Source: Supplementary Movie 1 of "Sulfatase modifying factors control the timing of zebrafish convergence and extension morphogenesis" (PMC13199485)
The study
The authors ask what sets the timing of convergence and extension, the gastrulation cell movements that narrow and lengthen the embryonic axis. They alter sumf1, which encodes an enzyme that activates sulfatases, and its paralog sumf2, which encodes an antagonist of that enzyme.

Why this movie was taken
Explants are pieces of blastoderm cut from the animal region of 512-cell embryos and cultured in medium. All received acvr1b* mRNA, a constitutively active Nodal receptor. Bright-field time-lapse, no fluorescent marker. Five labelled panels, left to right: WT control, sumf1 OE (overexpression by mRNA injection), MZsumf1-/- (lacking maternal and zygotic sumf1), sumf2 OE, MZsumf2-/-. Neighbouring explants are partly visible. Coloured asterisks added by the authors mark a scored event. Methods give one z-stack every 10 min for 6 h; the file has 28 frames, and whether each is one 10-min step is not stated. No clock or scale bar is visible in the frames supplied.

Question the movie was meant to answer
Does the shape of the explants change over time, and if so how and when in each condition?

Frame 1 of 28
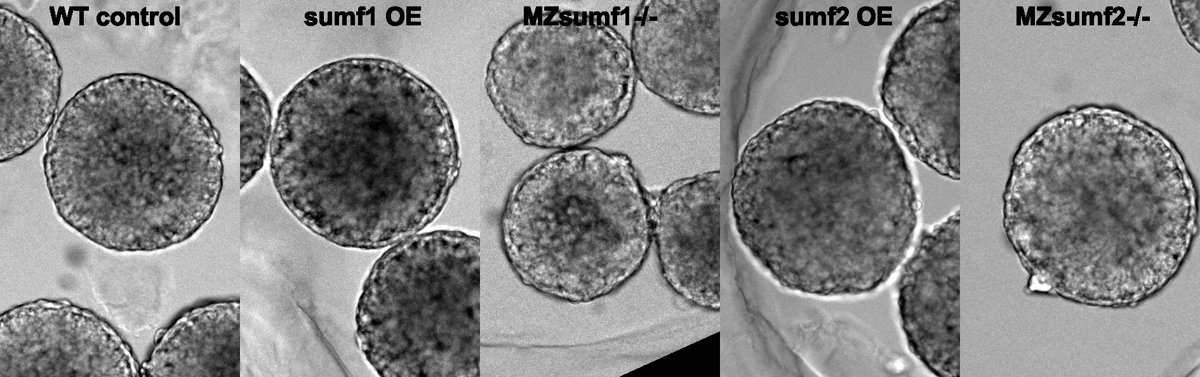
Each explant is a ball of embryonic blastoderm cut free of the yolk and the embryo's own Nodal-producing margin. Loosely adherent deep cells fill it, probably wrapped in part by the flat epithelial enveloping layer, which would explain the thin, smooth rim seen best in the sumf1 OE close-up. Without Nodal, comparable explants fail to extend. Here, active Acvr1b* drives Smad2 signalling from within, inducing mesendoderm. In explants given a Nodal ligand instead, neuroectoderm forms as well and cells align mediolaterally in a largely planar cell polarity-dependent way as the ball elongates (PMC7250581), so more than one tissue may drive extension.

Sumf1 converts a cysteine in the sulfatase active site to formylglycine, and Sumf2 opposes it. Because sulfatases remove sulfate from matrix glycosaminoglycans, among other substrates, changing this balance could alter the matrix or ligand availability. The movie tests whether that shifts when extension starts.

For now, all five explants are nearly spherical (length to width 1.02 to 1.07), so the cut edges have closed up and no long axis has emerged. Their dark centres mainly reflect thicker tissue. The MZsumf1-/- explant is smaller, with a slight shoulder at its edge, and the MZsumf2-/- one carries a small bright nub, probably extruded cells; neither is evidence of extension. No asterisk marks a scored event yet, giving all conditions a similar rounded starting point.

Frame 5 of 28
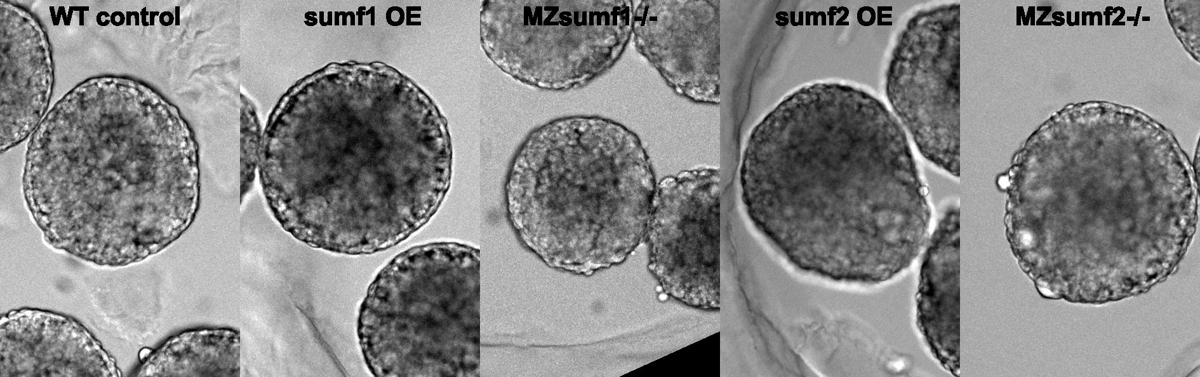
The sumf2 OE explant is the first to break its round symmetry visibly. One flank flattens while the adjoining end bulges and turns paler, giving a blunt, skewed outline that persists through frame 5, when it is 1.2 times as long as wide. Its Nodal-induced tissue is probably starting to polarize and intercalate, although individual cell movements cannot be resolved and the flattened flank lies against neighbours.

The authors' marks for extension onset appear at frame 3 for MZsumf1-/- and sumf2 OE and at frame 4 for WT. MZsumf1-/- and WT are still nearly round (about 1.05), so their onset rests on this scoring. sumf1 OE and MZsumf2-/- are unscored and round. sumf1 OE's surface layer has become bumpier and MZsumf2-/- has shed or extruded rounded cells, but neither gains an axis.

This order fits a model in which sulfatase activation holds extension back: losing Sumf1 or adding its antagonist releases the tissue early. The lead over WT is only one frame in single explants, less than two WT explants of this study differ from each other (frame 4 here, frame 8 in the sulf1 movie, if both start at the same stage), so early onset is tentative.

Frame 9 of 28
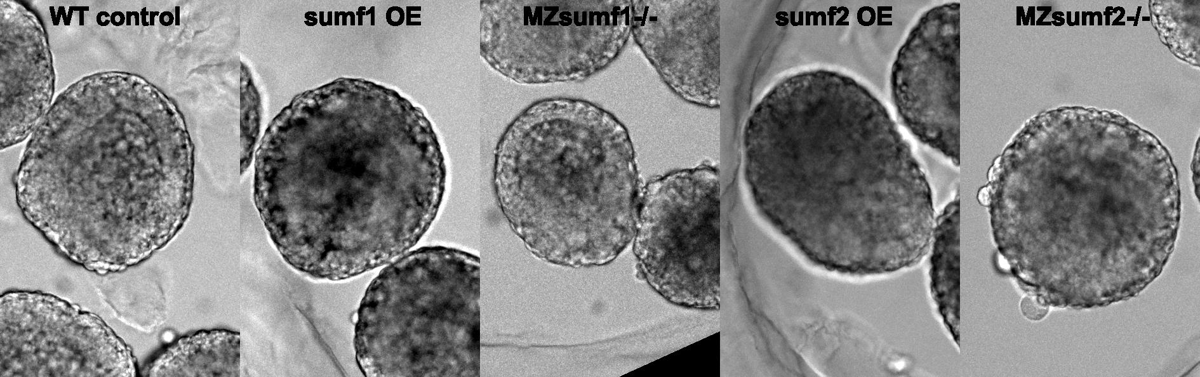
The sumf2 OE explant is now converging and extending as a whole. Its early bulge has grown steadily into a smooth, blunt oval, 1.4 times as long as wide. Neighbours may flatten one flank, but the opposite flank, which touches no explant, straightens too, so the lengthening is more likely driven by cells intercalating inside. MZsumf1-/- has also become slightly oval and WT angular, with a blunt corner at one end, so their early marks now have some visible support. The two are still close to each other in shape (about 1.2 and 1.15).

sumf1 OE is scored only at frame 8, four frames after WT, and its outline is still almost round. Its dark interior rearranges, perhaps through changes in local thickness or cell packing. MZsumf2-/- remains round and unscored, with a few rounded cells clinging to its surface.

Excess Sumf1, or loss of its antagonist, thus goes with later onset than in this WT, which is what sulfatase activity restraining extension would predict. A general injection delay is less likely, since sumf2 OE is early. But frame 8 is also when the WT explant of the study's sulf1 movie is scored, so ordinary variation or explant stage could account for sumf1 OE's lateness.

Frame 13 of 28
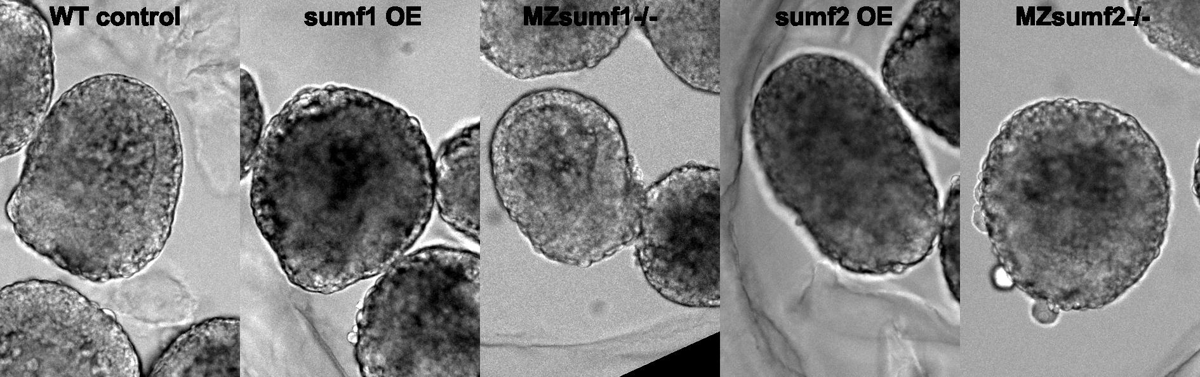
The early explants are now extending while the late ones are only beginning to lose their roundness. sumf2 OE goes furthest, narrowing and lengthening steadily into a clear ellipse 1.6 times as long as wide. MZsumf1-/- and WT follow more slowly (1.3 and 1.25): MZsumf1-/- becomes a fuller oval, and WT lengthens while keeping its blunt corner. Such gradual narrowing with lengthening fits continued mediolateral intercalation, though cell exchanges remain unresolved. Both also gain an internal line that sets a dense, coarse-grained mass apart from a paler shell beneath one flank, probably two tissue layers separating.

MZsumf2-/- is scored last, at frame 11, seven frames after WT, and is barely oval even now. sumf1 OE, five frames past its mark, is only slightly angular; new contact with a neighbour may flatten one flank. At one end its pale, bumpy outer cells have become more distinct from the dense interior, perhaps as tissue layers sort apart.

Both changes expected to raise sulfatase activation thus go with late onset relative to this WT. Because MZsumf2-/- needs no added sumf1, overexpression toxicity cannot explain both delays, although differences in explant stage or size, and the spread between WT explants, could still contribute.

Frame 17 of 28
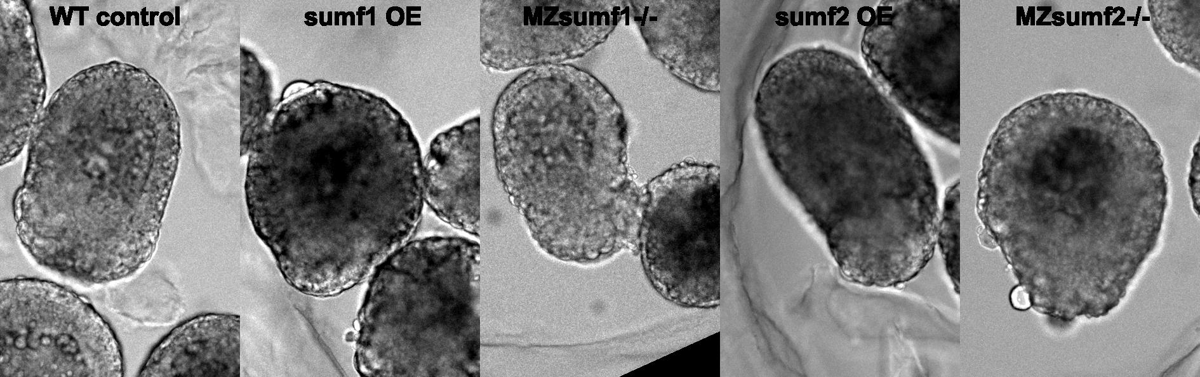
The delayed MZsumf2-/- explant is now visibly breaking symmetry. Step by step, its round body tapers into a pear, with a paler, narrowing end opposite a rounded, dense one. Cells are probably intercalating at the tapering end, where the tissue may be thinning. Whatever delayed this Sumf2-deficient explant has postponed shape change without abolishing it, pointing to altered timing rather than a lost ability to move.

The early explants keep remodelling. WT narrows as it lengthens, and its corner softens. sumf2 OE gains a distinct, narrower, paler tip, so narrowing is now strongest at one end. MZsumf1-/- elongates markedly and gains a waist on the flank joined to its neighbour, while its other end grows up against a second neighbour. Intercalation may therefore be combining with a pull at one contact and a push at the other.

sumf1 OE lags most, with only a blunt taper emerging at one end, although it was scored three frames before MZsumf2-/-. At the other end, a clear blister lifts from the surface, perhaps fluid under the enveloping layer or a swollen cell. The pale outer patch nearby shrinks, weakening my earlier suggestion of layers sorting apart there.

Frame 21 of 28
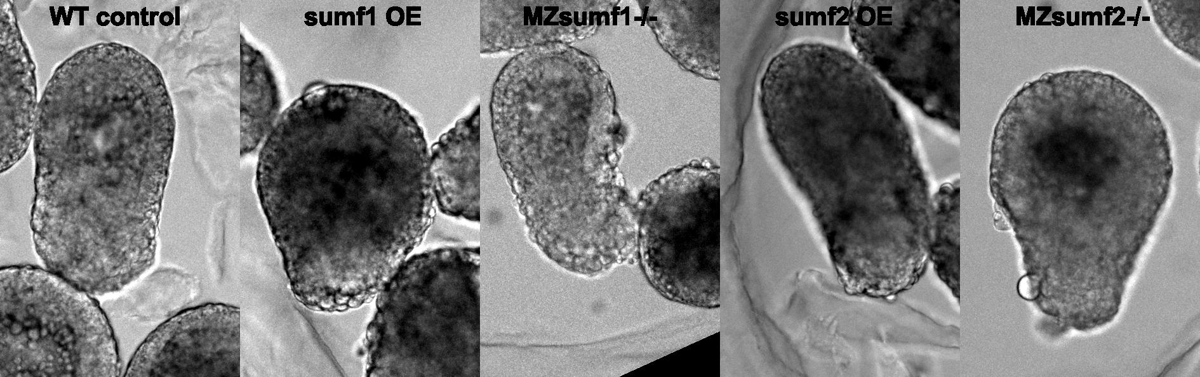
All five explants are now extending, and in most of them one end narrows more than the other. sumf1 OE finally gains a clear axis: its blunt taper becomes a paler, narrower lobe, while the rest stays broad and dense. Rounded cells bulge at the lobe's tip, probably loosely held surface cells. Contact with the neighbour may shape one side, but the free flank straightens too, favouring active convergence. The blister at the opposite end largely subsides, so it seems incidental to extension.

MZsumf2-/- draws its tapered end into a longer neck, again leaving a round, dense body. In both, cells probably intercalate mainly in the pale end, where the tissue may be thinning. The delayed explants thus retain the ability to extend, supporting altered timing rather than a block.

WT and sumf2 OE slim and lengthen further, WT by about a tenth in four frames and sumf2 OE by half that. A small pale spot sharpens within WT's dense end, perhaps the start of a gap between its cells. MZsumf1-/- bends around its waist. It is held by one neighbour at its waisted end and abuts another at the opposite end, so it may be buckling as it lengthens; unequal extension of its flanks is another possibility.

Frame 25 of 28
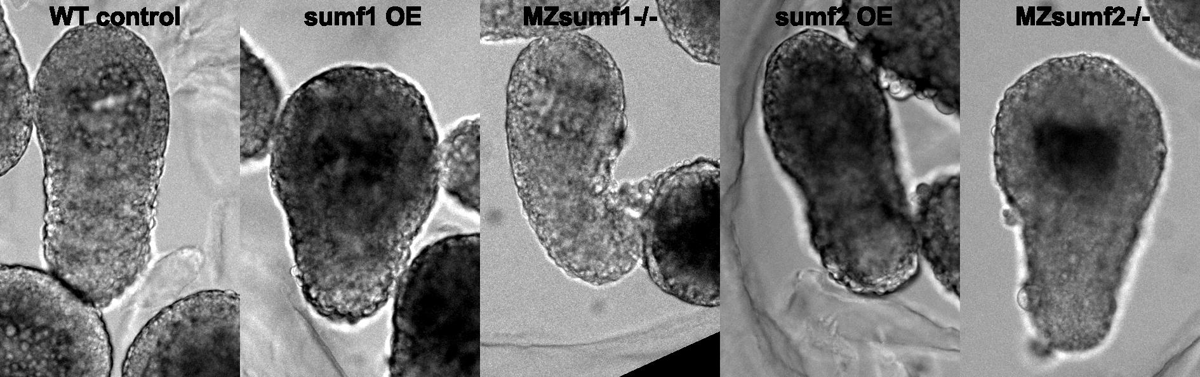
The delayed explants now extend about as fast as WT, so the late start has not slowed the movement afterwards. In four frames WT gains about 18% of its starting diameter, MZsumf2-/- 17% and sumf1 OE 14%. sumf1 OE steadily draws out its lobe while its dense body narrows and a pale gap opens in its dark core. MZsumf2-/- lengthens its neck into a straight, blunt stalk as its dark core becomes more compact and sharp-edged, probably thicker or tightly packed tissue. Continued mediolateral intercalation in the pale stalks could account for both.

WT also develops a rounded head and a narrower stalk, so a head and stalk is a form shared by early and late explants, probably reflecting unequal regions of strongly and weakly convergent tissue. sumf2 OE gains a waist while lengthening only modestly. It may be nearing the end of its extension, or lengthening out of the plane of view, since it narrows more than its added length accounts for.

The pale spot in the WT head blurs and then returns as a sharper slit, possibly a small cavity or tissue boundary. MZsumf1-/- lengthens slightly and stays bent between its two neighbours, with loose cells bridging to one of them, so tethering remains plausible.

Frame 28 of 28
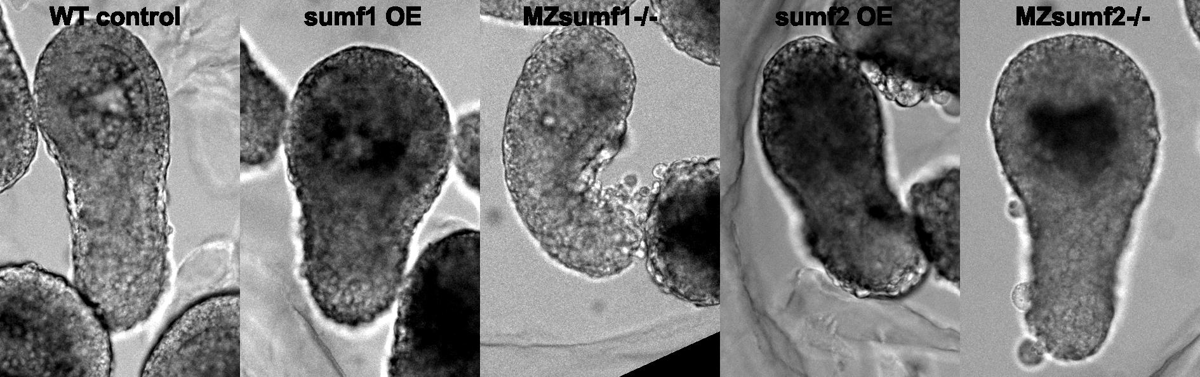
WT and the two late-starting explants are still extending as the movie ends, while sumf2 OE and MZsumf1-/- have nearly stopped. WT lengthens fastest, by about 12% in three frames, as its stalk narrows. MZsumf2-/- draws its stalk out by about 10%, and sumf1 OE gains 9%, separating a rounded head from a straighter stalk whose bumpy tip smooths. sumf2 OE gains almost no length and only deepens its waist. An early start alone does not explain who stops, because WT was scored only one frame after the two that slow. Lengthening out of view, or the neighbour at its tip, may hide further extension in sumf2 OE.

The pale slit in the WT head widens into a small space ringed by rounded cells, favouring a cavity over a simple tissue boundary.

MZsumf1-/- curls into a C: its end-to-end length falls slightly, and it gains little even along its curve. Both ends still touch neighbours, so confinement, tethering and unequal extension of its flanks cannot be separated here. All five explants end with an axis, so neither raising nor lowering sulfatase activation abolishes extension here.

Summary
Constitutively active Acvr1b* switches on Nodal signalling inside each explant. In comparable Nodal-ligand explants, mesendoderm and neuroectoderm form and cells align mediolaterally through planar cell polarity signalling (PMC7250581), so the ball narrows and lengthens without the embryo's own margin. Sumf1 activates sulfatases and Sumf2 opposes it, probably altering matrix sulfation or ligand availability.

All five explants began nearly round. The authors' onset marks appear at frame 3 for MZsumf1-/- and sumf2 OE, frame 4 for WT, frame 8 for sumf1 OE and frame 11 for MZsumf2-/-. If frames are 10 min apart, these fall about 20, 30, 70 and 100 min into the movie. (The legend's colour key for early and late marks appears swapped relative to their order here.) The explants became 1.5 times as long as wide at frame 12 (sumf2 OE), 17 (MZsumf1-/-), 18 (WT), 21 (MZsumf2-/-) and 25 (sumf1 OE). At frame 28 (about 270 min on that assumption) all five had an axis, and WT and the delayed explants had formed stalks. Cell intercalation and sulfatase activity were not visible.

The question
All five explants change from round to elongated, and the conditions differ mainly in when this becomes visible. Within this movie, sumf1 OE and MZsumf2-/- clearly lag WT: compare frame 9 with frames 17, 21 and 28. sumf2 OE is clearly ahead of WT in shape from frame 5 on, although its mark leads by only one frame. MZsumf1-/- is hardly distinguishable from WT in shape, so its early onset rests on the asterisk. The opposite directions fit sulfatase activation restraining onset. In the study's sulf1 movie, too, MZsulf1-/- is marked first (frame 3) and sulf1 OE last (frame 9), and in Xenopus animal caps Sulf1 overexpression reduces activin-induced convergent extension (PMC4379729).

The caution is explant-to-explant variation. The WT explant in the sulf1 movie is marked at frame 8 and reaches 1.5 only at frame 21, as late as MZsumf2-/- here, and neighbours in its sulf1 OE panel elongate well before the marked one. Movies may start at different stages. One explant per condition, differing size, neighbour contact and unstated frame timing prevent a firm conclusion or a test of mechanism.

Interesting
1. Most explants extend from one end, leaving a rounded head, and MZsumf2-/- keeps a compact dark core there (frames 17–28). In Nodal-ligand explants, Smad2 activity is asymmetric and mesoderm genes sit at one end (PMC7250581), so uneven mesendoderm is a likely cause; self-polarization is another. I am confident of the shape, not the cause. Imaging pSmad2 and tissue markers before and after onset would distinguish these.

2. WT and the late explants keep extending to the end, while sumf2 OE and MZsumf1-/- nearly stop lengthening by frames 25–28. Low sulfatase activation might shorten extension as well as advance it, but sumf2 OE may be lengthening out of view and MZsumf1-/- is confined, so confidence is low. Longer movies of many isolated explants, aligned to onset and measured in three dimensions, could separate start, rate and stopping time.

3. MZsumf1-/- bends into a C, with loose cells gathered in its concave flank and a neighbour touching each end (frames 21–28). Buckling between contacts, tethering, unequal flank extension or weakened adhesion could contribute. The bend is certain; a genotype effect is a guess. Culturing explants singly, tracking labelled cells and rescuing with sumf1 would test this.

